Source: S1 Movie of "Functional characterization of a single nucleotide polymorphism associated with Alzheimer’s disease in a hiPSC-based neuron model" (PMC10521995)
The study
The authors use CRISPR/Cas9 to put the variant rs148726219 (C>T, in introns of FOSB and ERCC1) into human iPSC line BIONi010-C-13, as one or two copies, turn the clones into excitatory neurons by doxycycline-induced NGN2, and compare them with an unedited clone.

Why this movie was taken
It shows live calcium activity in the heterozygous clone HET-2D2; companion movies show the wild-type (WT-2A1) and homozygous (HOM-2H6) clones. Neurons carry the calcium sensor GCaMP6f under the synapsin promoter, delivered by AAV6 on day 7 (shown in grey, brighter when calcium rises). Imaging was on about day 45, on an Opera Phenix at 37°C and 5% CO2. Single panel, no stimulus mentioned. 2000 frames were acquired; the methods say 3 Hz but a figure legend says 1 s per frame, so timing is unsure. No clock or scale bar.

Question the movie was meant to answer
What calcium activity do these neurons show over time and across the field, and how does it compare with the other genotypes?

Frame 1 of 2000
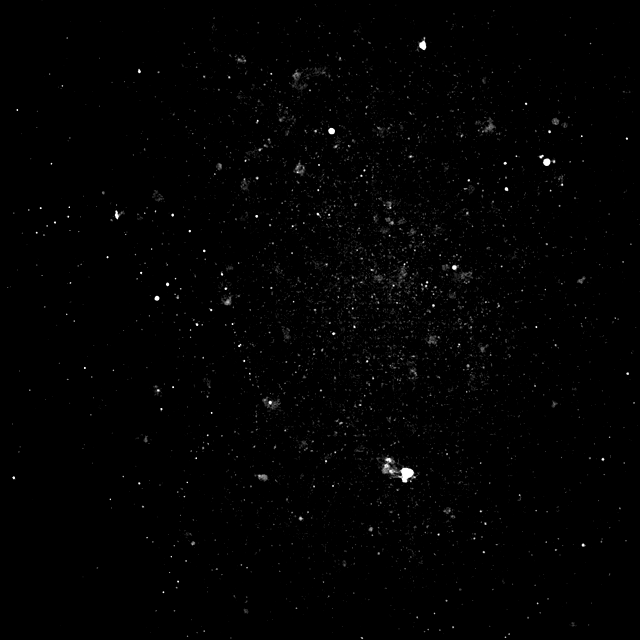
These are human excitatory neurons, made by forcing iPSCs to express NGN2 and matured to about day 45, when such cultures typically have glutamatergic synapses and fire spontaneously. When a neuron fires, voltage-gated channels admit calcium, and at active synapses NMDA receptors add more. GCaMP6f binds that calcium and brightens within a fraction of a second, then dims as pumps and exchangers clear it. At one to three frames per second, the sensor reports bursts better than single spikes. With no stimulus mentioned, the recording asks how often neurons carrying one copy of rs148726219 become active on their own, and whether they do so singly or together through synapses.

The network looks mostly at rest: most of the field is dark, with only faint, soma-sized patches, as expected from GCaMP6f's dim low-calcium state. A few compact bodies are saturated, including one beside a clumped, moderately bright neighbour in the lower part of the field. They could be active neurons, but also overloaded or dying cells or fluorescent debris; only a rise and fall over time would identify activity. Some small puncta line up in a curved row, probably varicosities along an axon or fragments of one. One frame cannot show firing rate, synchrony or any effect of genotype.

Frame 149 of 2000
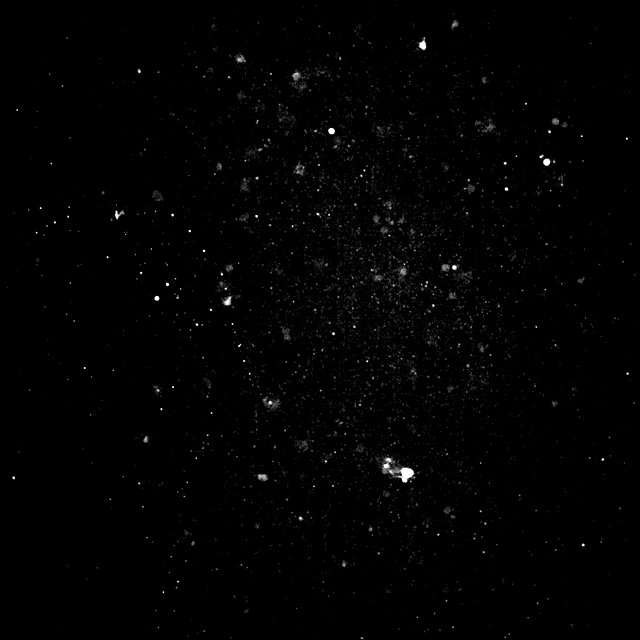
The neurons fire together, repeatedly. Across the field, dozens of somata and their processes light up at the same moment around frames 29, 69, 109 and 141, 32–40 file frames apart, and each time fall most of the way back within about 8–12 file frames as calcium is cleared. Over 90% of the responding cells take part in each event. The modest signal at 149 is the fading tail of the burst at 141, carried by somata that clear calcium slowly. Such widespread coincidence without stimulation probably reflects network bursts: recurrent glutamatergic excitation recruits neighbours until potassium currents and synaptic depression end it. In other NGN2 neurons grown with astrocytes, blocking AMPA receptors abolishes network bursts [PMC11067005]. A focus shift is unlikely, because the small puncta stay unchanged while somata brighten.

Not all activity is collective. Toward the left, one soma keeps a high, fluctuating signal and rises at 49 while most others are dim, so it probably also fires between bursts. An upper-right soma flickers repeatedly between them.

Most compact saturated bodies never change, making debris or dying cells likelier than active neurons, although clipping could hide changes. The clumped cell beside one of them brightens with the network. A genotype effect cannot be read from this clone alone.

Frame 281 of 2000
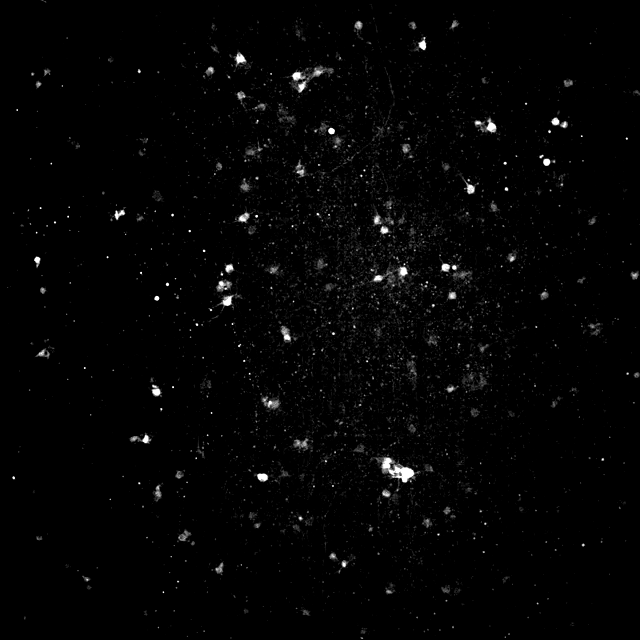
The network rests for about 72 file frames after the burst at 141, its longest pause so far, then bursts across the whole field at 213, 245 and 281. Intervals of 32 and 36 file frames follow that pause, so full recruitment returns quickly. The modest signal at 215 belongs to the burst at 213, already falling. The same cells take part each time, in nearly the same relative strengths, as expected if a stable, synaptically connected population is repeatedly recruited. The bursts at 213 and 281 build over two distinct images, and calcium falls to about a third of its peak by the next image, so a single view often catches a fading tail.

At 281 calcium is also raised in neurites: short processes extend from several somata and long, thin fibres appear in the upper field. Spikes opening calcium channels along these processes, plus synaptic entry in dendrites, probably explain this. Neurons near the edges that were almost invisible at rest now appear, so their earlier darkness reflected low calcium rather than absent sensor. The round saturated bodies still do not change, which again favours debris or dying cells.

During the pause, a soma left of centre brightens alone at 165 and again near 193, probably firing independently.

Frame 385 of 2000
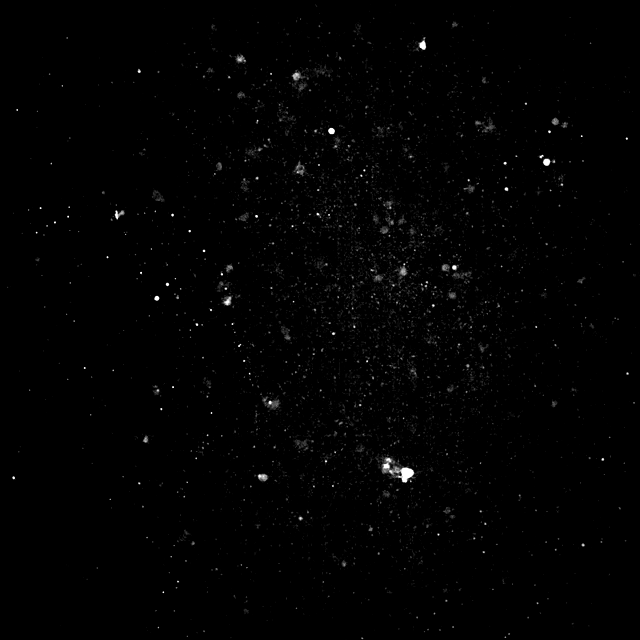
The network bursts three more times, at 317, 361 and 381, after intervals of 36, 44 and only 20 file frames. All three span the field, with somata, edge neurons and processes lighting up together. Because frames in the file are partly repeated, these intervals do not convert safely into seconds.

The bursts recruit nearly the same cells in nearly the same proportions. That supports a stable connected population, with enough recovery from synaptic depression and potassium-mediated afterhyperpolarization to fire strongly again. The burst at 381 follows its predecessor most closely and is somewhat weaker, with about 85% of the cells clearly raised instead of over 90%. Incomplete recovery could explain that, although it also builds over two distinct images, so its peak may have fallen between them. At 385 many burst participants are still modestly raised without visible long fibres: this is the tail of the burst at 381.

Between bursts most cells are quiet, but an upper-right soma brightens briefly and alone, clearly so around 350. Since it also joins every shared burst, it seems to combine its own firing with network drive.

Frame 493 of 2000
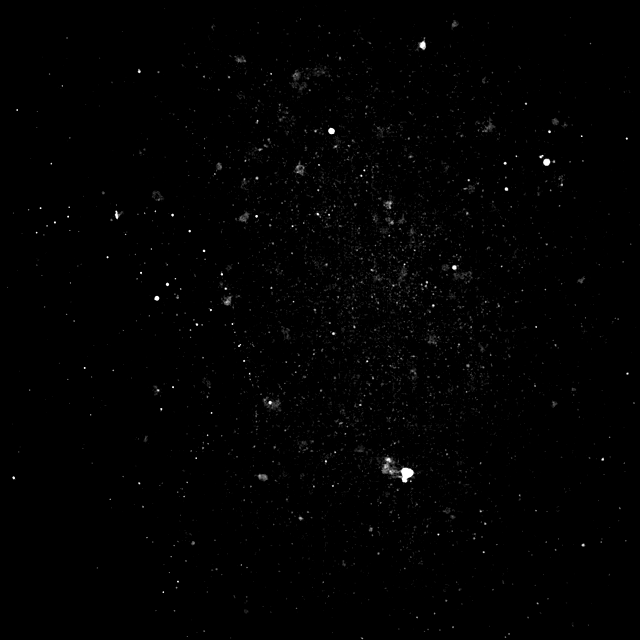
The network rests, fires one full-strength burst at 433, and returns to rest. The burst recruits about 95% of the responding cells, including edge neurons and processes, and comes 52 file frames after the one at 381. The modest signal at 439 is its fading tail, and calcium is near resting level by about 441. The later quiet, to 493, lasts some 60 file frames. Variable pauses between bursts of similar size suggest that recovery permits a burst without fixing its moment; chance firing in excitable cells may decide when recurrent excitation takes hold.

Several neurons are active during the quiet. An upper-right soma flickers every few images, and a soma left of centre rises around 457 and again at 493, when one in the upper centre also rises. A neuron near the top edge begins to brighten by 421, before the burst at 433, and is rising again by 489. All but the upper-centre cell are strongly active in the shared burst, so they are connected to the network yet can fire without recruiting it. None is shown to be a trigger.

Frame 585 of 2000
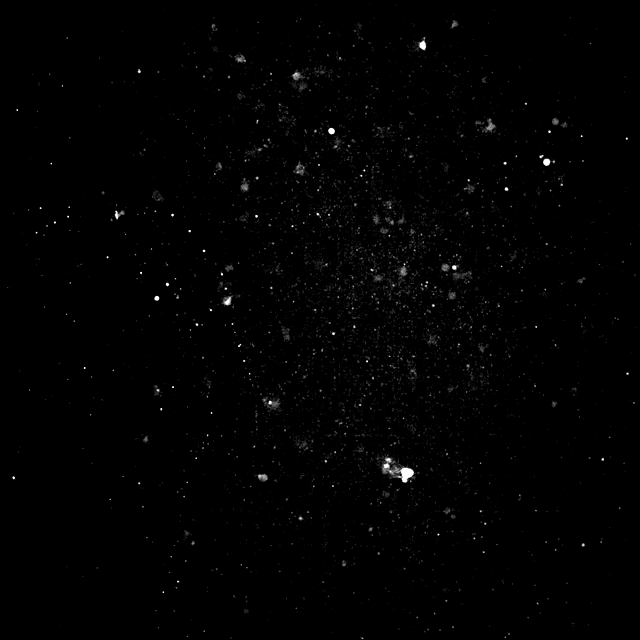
The network bursts at 497, 533 and 577, each time across the whole field, with edge neurons, long fibres and the clump beside the saturated body lighting up. Pauses of 64, 36 and 44 file frames precede them. The signals at 539 and 585 are fading tails of the second and third bursts. More than 90% of responding cells take part in each, again fitting recurrent glutamatergic drive that ends itself and recovers.

Burst length varies. Calcium remains high for two successive images at 497–501 and stays well raised at 581, whereas after 533 it drops to about a third at once. Longer firing, or a second volley soon after the first, would explain the slower fall, though bursts caught at different moments would also differ.

The soma left of centre that was raised alone at 493 fires strongly in all three bursts and dims between them. It is therefore well coupled to the network; its small solo rises show that it also fires without recruiting its neighbours. It clears calcium quickly, so it is already dim at 539 and 585, when slower cells remain raised.

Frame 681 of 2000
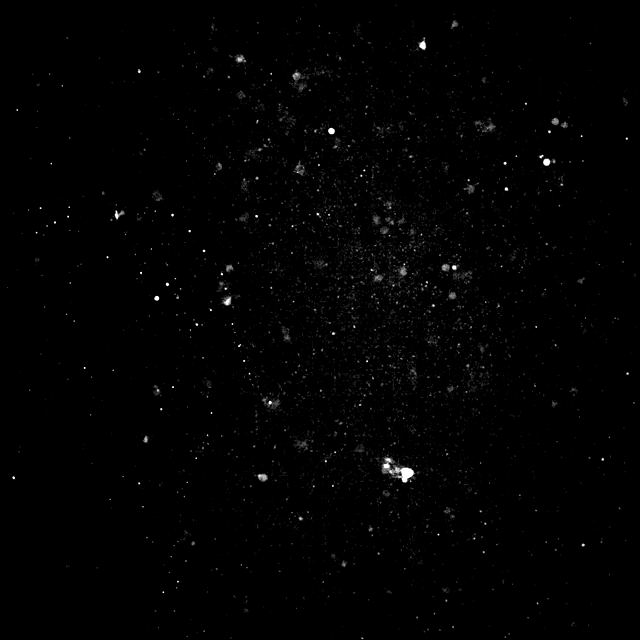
The network completes two more full bursts, at 629 and 677, after pauses of 52 and 48 file frames. Both recruit about 91% of responding cells, with edge neurons, processes and faint long fibres, and both fall to about a fifth of their peak within the next image. The modest signals at 633 and 681 are their tails. Recurrent excitation followed by synaptic depression and afterhyperpolarization could set such a rhythm. The steep fall reflects an abrupt end to firing and fast clearance by pumps and exchangers.

The relative brightness of cells is nearly the same in both bursts, so recruitment itself is stable. Differences seen in the tails more probably reflect how fast each cell clears calcium than which cells joined.

Between the bursts some neurons fire without the field. The soma left of centre rises at 613 and more weakly at 661, and a soma left of the upper centre stays raised from 661 to 669. The upper-right soma keeps flickering. Each of these also joins the shared bursts, so they are excitable members of the network and not a separate population.

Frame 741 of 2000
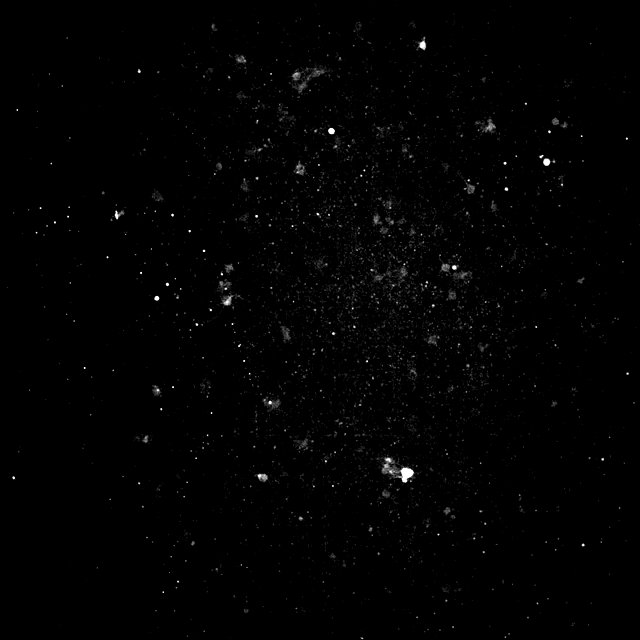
The network finishes the burst of 677 by about 685, stays collectively quiet for roughly 50 file frames, and is starting a new burst at 741. By 741 about two fifths of the responding cells are already raised, well below their usual peak, although the field was dim at 737. The cell toward the left, central neurons and the elongated structure in the upper field rise together. This is therefore the rising edge of shared recruitment, unlike the fading tails seen in many other modest views. The long quiet phase fits slow recovery of transmitter release and excitability before recurrent excitation takes hold again.

The elongated structure, so faint in fading tails, is already bright here. Thin processes change calcium faster than somata because they have more membrane per volume, so they probably fill early and empty early.

During the quiet phase one soma left of the upper centre brightens gradually, stays raised from about 701 to 721 and fades by 733, while its neighbours remain dim. That is a slow, solitary event, probably prolonged firing or calcium entry of its own, which recruits no one. The soma left of centre rises briefly at 717 and 737.

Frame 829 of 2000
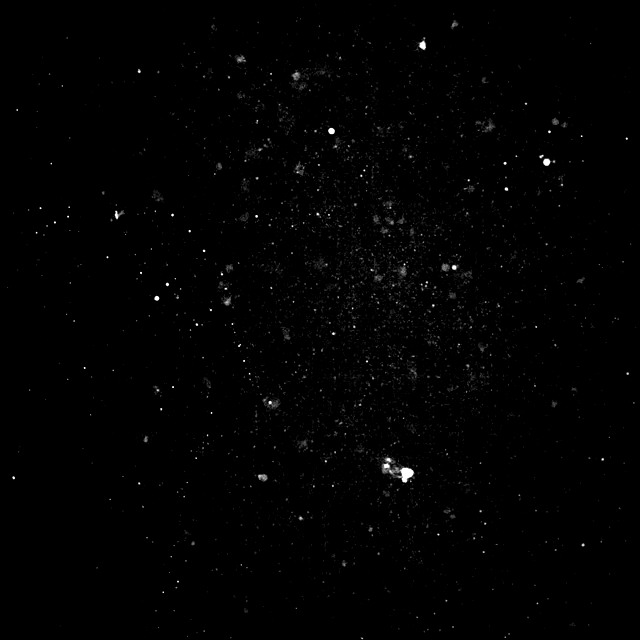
The network peaks at 745, completing the burst that began at 741, and then bursts again at 761, 797 and 821, after intervals of 16, 36 and 24 file frames. The last three are smaller than the one at 745: only 60–77% of responding cells are clearly raised at their brightest view, compared with about 91%. Incomplete recovery of transmitter release or excitability would explain weaker bursts at close spacing. Sampling matters too, because the bursts at 761 and 821 each stay raised over two successive images, and the true peak may lie between them.

Those two bursts reveal an order within a burst. At 761 and 821 thin processes and the elongated upper-field structure are relatively bright; one image later they have faded while compact somata remain bright. Processes fill and empty first, as expected from their larger membrane area per volume, and somata follow more slowly.

The modest signals at 770 and 800 are tails of these bursts, and so is 829, by which time most cells are near rest. The core of somata beside the saturated spot, in the centre and in the lower clump is the same throughout, so these are repeated activations of one population.

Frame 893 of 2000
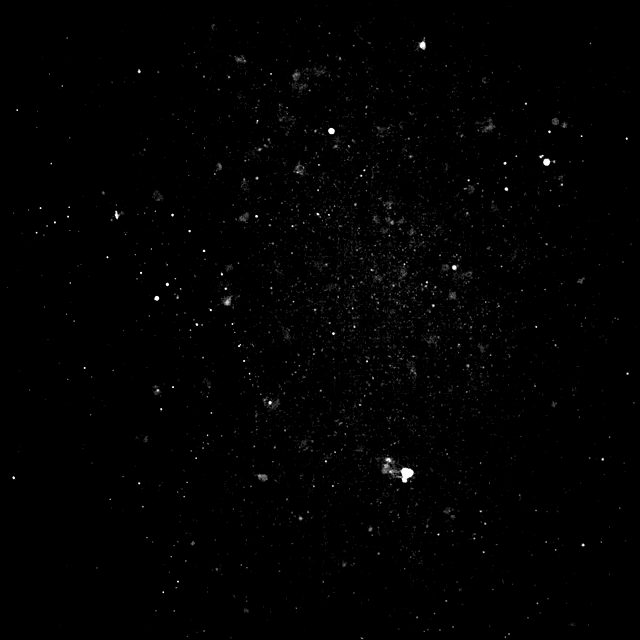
The network stays at low calcium throughout this interval: no field-wide burst occurs between 829 and 893. The last signal of the preceding burst has gone from most cells by 833, although the soma near the top edge stays raised to about 837, so that cell clears calcium more slowly or fires longer than its neighbours.

The upper-right soma fires repeatedly through the quiet, in brief separate flickers at about 837, 849, 861, 877 and 885. At 861 its flicker coincides with a rise in a soma in the upper left, the leftward group and weakly a few central cells; about a tenth of the responding cells take part. This could be overlap by chance, or partial recruitment that failed to spread, as expected if synapses were still depressed or inhibitory potassium currents persisted. The top-edge soma then rises alone from 865 to 873. The upper-right cell is not shown to be a trigger, since most of its flickers have no companions.

At 893 the soma left of centre is raised while its neighbours stay dim, again suggesting local activity. Individual firing therefore continues while collective recruitment is held off.

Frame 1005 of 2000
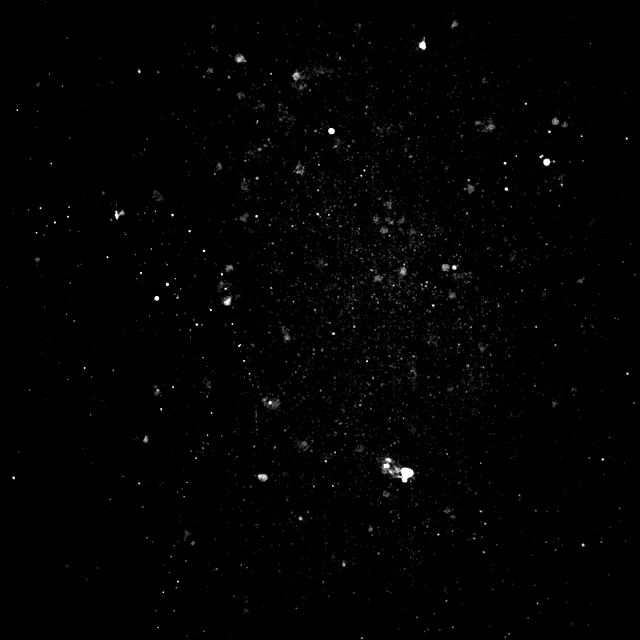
The network ends its quiet stretch with a full burst at 897, 76 file frames after the one at 821, and bursts again at 953, 981 and 1001. All four span the field, with about 89–95% of responding cells, edge neurons and processes included. The intervals shorten, from 56 to 28 to 20 file frames, without loss of strength, so recovery from synaptic depression and afterhyperpolarization is sufficient even after 20. The burst at 897 is slightly larger than those that follow, as might be expected after a long rest, but the difference is small.

The signals at 986 and 1005 are tails of two separate bursts, not one prolonged event. Central cells return to near rest between them, and the slow neuron near the top edge falls to baseline by 997 before rising again at 1001. At 1005 the elongated structure in the upper field has already dimmed while the soma at its end is still bright, as expected if thin processes clear calcium sooner.

The same somata respond in similar proportions each time, which again supports one connected population that is repeatedly recruited.

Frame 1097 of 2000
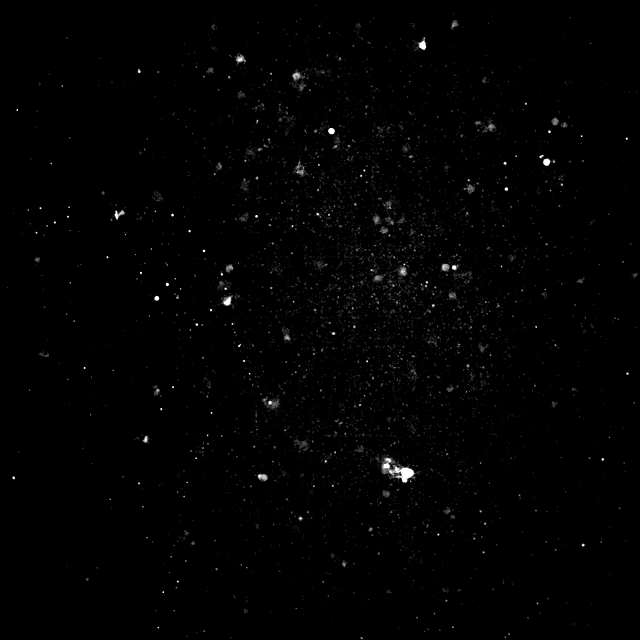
The network rests for about 52 file frames after the burst at 1001, then fires three full bursts at 1053, 1065 and 1093. The first two are only 12 file frames apart, the closest pair so far, yet the second is almost as strong: about 91% of responding cells are raised, compared with 93%. Calcium falls to near rest between them, so they are separate bursts. A network that can burst again so soon cannot be fully depressed after each event; fast recovery of transmitter release, or depression too mild to prevent recruitment, would allow it.

At each burst somata brighten strongly, neurites extend visibly from several, and edge neurons hardly seen at rest appear. The elongated structure in the upper field lights up each time. By 1082 nearly all cells are at baseline, and the modest signal at 1097 is the tail of the burst at 1093.

At 1049, just before this run, one soma in the upper centre is raised while most of the field is dim. It flickers often without a burst following, so it probably fires independently and is not shown to be a trigger.

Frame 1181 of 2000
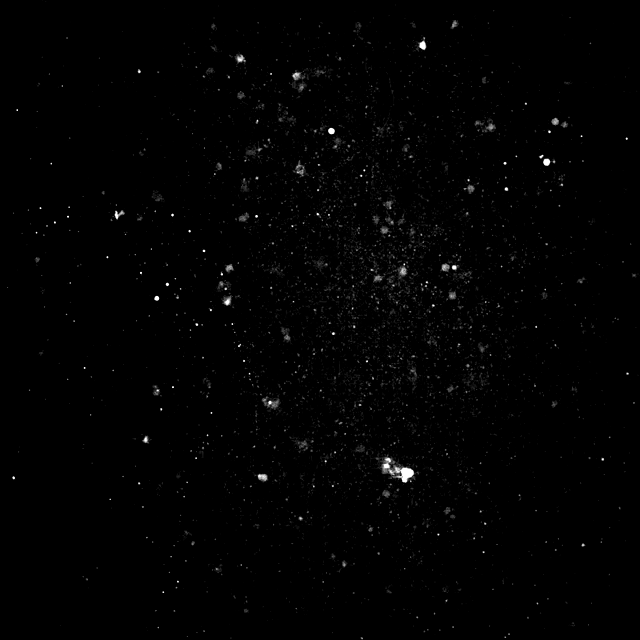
The network fires three more field-wide bursts, at 1125, 1145 and 1177, after intervals of 32, 20 and 32 file frames. Together with the preceding three they make a run of six strong bursts, 12–32 file frames apart. The bursts at 1125 and 1145 recruit over 90% of responding cells, with calcium visible in neurites, the elongated structure and edge cells; the one at 1177 is slightly smaller. Gradual build-up of depression or of slow potassium currents could weaken the last one, but a single burst cannot show that.

The signals at 1153 and 1181 are tails of the bursts at 1145 and 1177. They are clearest in the left-hand group and the neuron beside the saturated spot, cells whose calcium falls comparatively slowly. Faint traces of a long fibre in the upper field at 1181 fit a burst that has only just passed its peak.

No long rest precedes these strong bursts, so a long quiet period is not needed for full recruitment. Burst after burst draws in nearly the same cells in the same proportions, which makes a stable connected population the simplest reading.

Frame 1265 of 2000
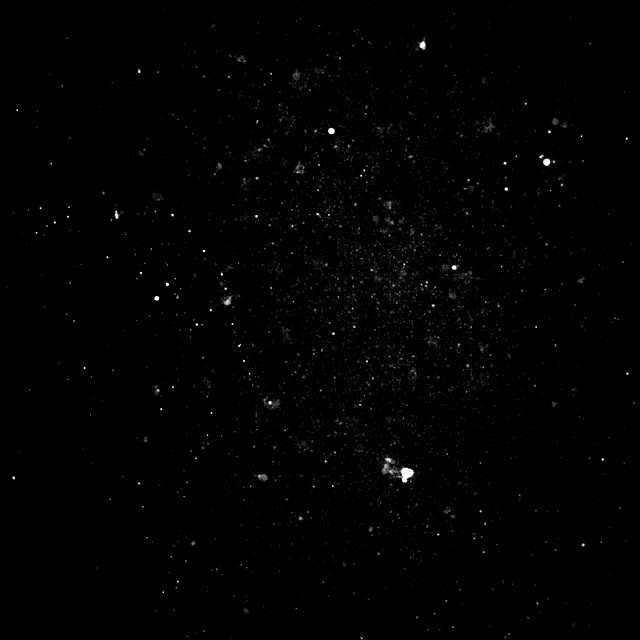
The network goes quiet, ending a run of six strong bursts between 1053 and 1177. The last burst has cleared by about 1189: central somata, the neuron beside the saturated spot and the lower-field clump lose signal together, and no field-wide burst occurs through 1265. At 88 file frames since 1177 this is the longest collective pause so far. Several closely spaced bursts may have left transmitter release depleted or slow potassium currents engaged. In a model fitted to human neuronal networks, a slow afterhyperpolarizing current is what ends network bursts [PMC11589196]; nothing here reports which mechanism holds this network back.

Some neurons remain excitable meanwhile. The upper-right soma fires in a series of brief, separate flickers, at about 1205, 1217, 1229, 1237, 1249 and 1261, without recruiting the field. The soma left of centre rises at 1193, 1237 and 1257, and the soma near the top edge is raised from about 1241 to 1253. The left-hand cell keeps a moderate, fluctuating signal, which may mean frequent low-rate firing or higher resting calcium. Individual spikes therefore continue while collective recruitment fails.

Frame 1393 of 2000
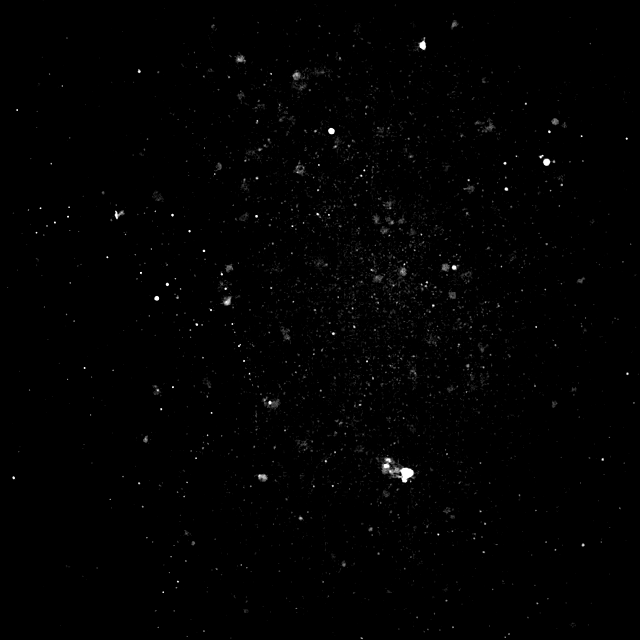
The network breaks its long pause with a strong field-wide burst at 1269, 92 file frames after the one at 1177, and bursts again at 1321, 1361 and 1389. The intervals shorten from 52 to 40 to 28 file frames, as they did after the quiet before 897. Each burst recruits at least 90% of responding cells, including edge neurons and the elongated structure. The burst at 1269 is somewhat larger than the next two, which may reflect fuller recovery after rest, though those at 1361 and 1389 grow again as the intervals shorten. Slow recovery of transmitter release or excitability could explain the pause, but by itself does not predict burst size.

The weak rise at 1329 and the modest signal at 1393 are tails of the bursts at 1321 and 1389. Neurites are dark at 1393 because thin processes have already cleared their calcium.

Some cells outlast or depart from the bursts. A soma left of the upper centre stays raised for about 20 file frames after 1269, probably through continued firing. The upper-right soma flickers at 1285 and several times later, consistent with independent firing between bursts.

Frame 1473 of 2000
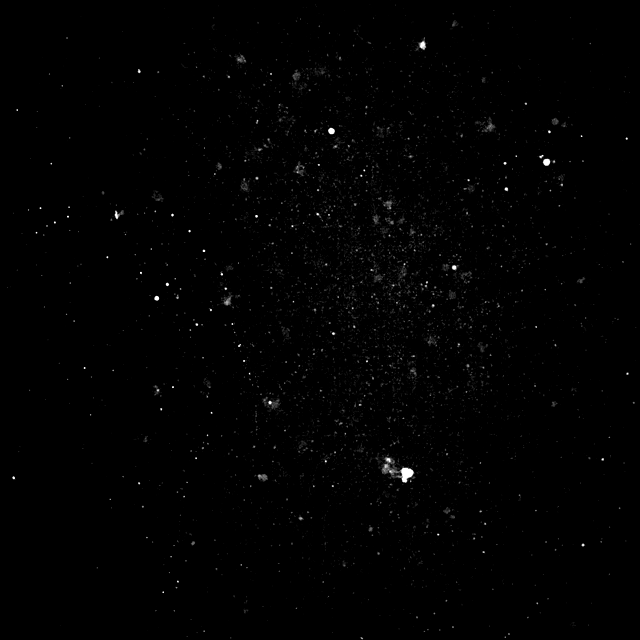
The network fires one field-wide burst at 1433 and rests on either side of it. The tail of the burst at 1389 is gone by about 1397, so 44 file frames separate the two. At 1433 somata brighten across the field, including edge neurons hardly visible at rest and the elongated structure in the upper field, and short processes fill with calcium. It is somewhat smaller than most earlier bursts, with about 80% of responding cells clearly raised. By 1437 nearly all are near baseline, so the burst ends abruptly and pumps and exchangers clear the load fast.

Around 1461 one central soma fires on its own, and calcium also fills its short process toward a neighbouring soma, which stays dark. The soma reaches about 70% of its usual burst level, is dim at 1465 and rises again at 1469. This neuron joined the burst at 1433, so burst participants can also fire alone, and strongly. Its output did not visibly recruit others, probably because one neuron's synaptic drive is too weak or synapses were still depressed. A soma left of the upper centre is raised over the same period, from about 1453 to 1469; with the rest of the field dim, nothing shows that the two are linked.

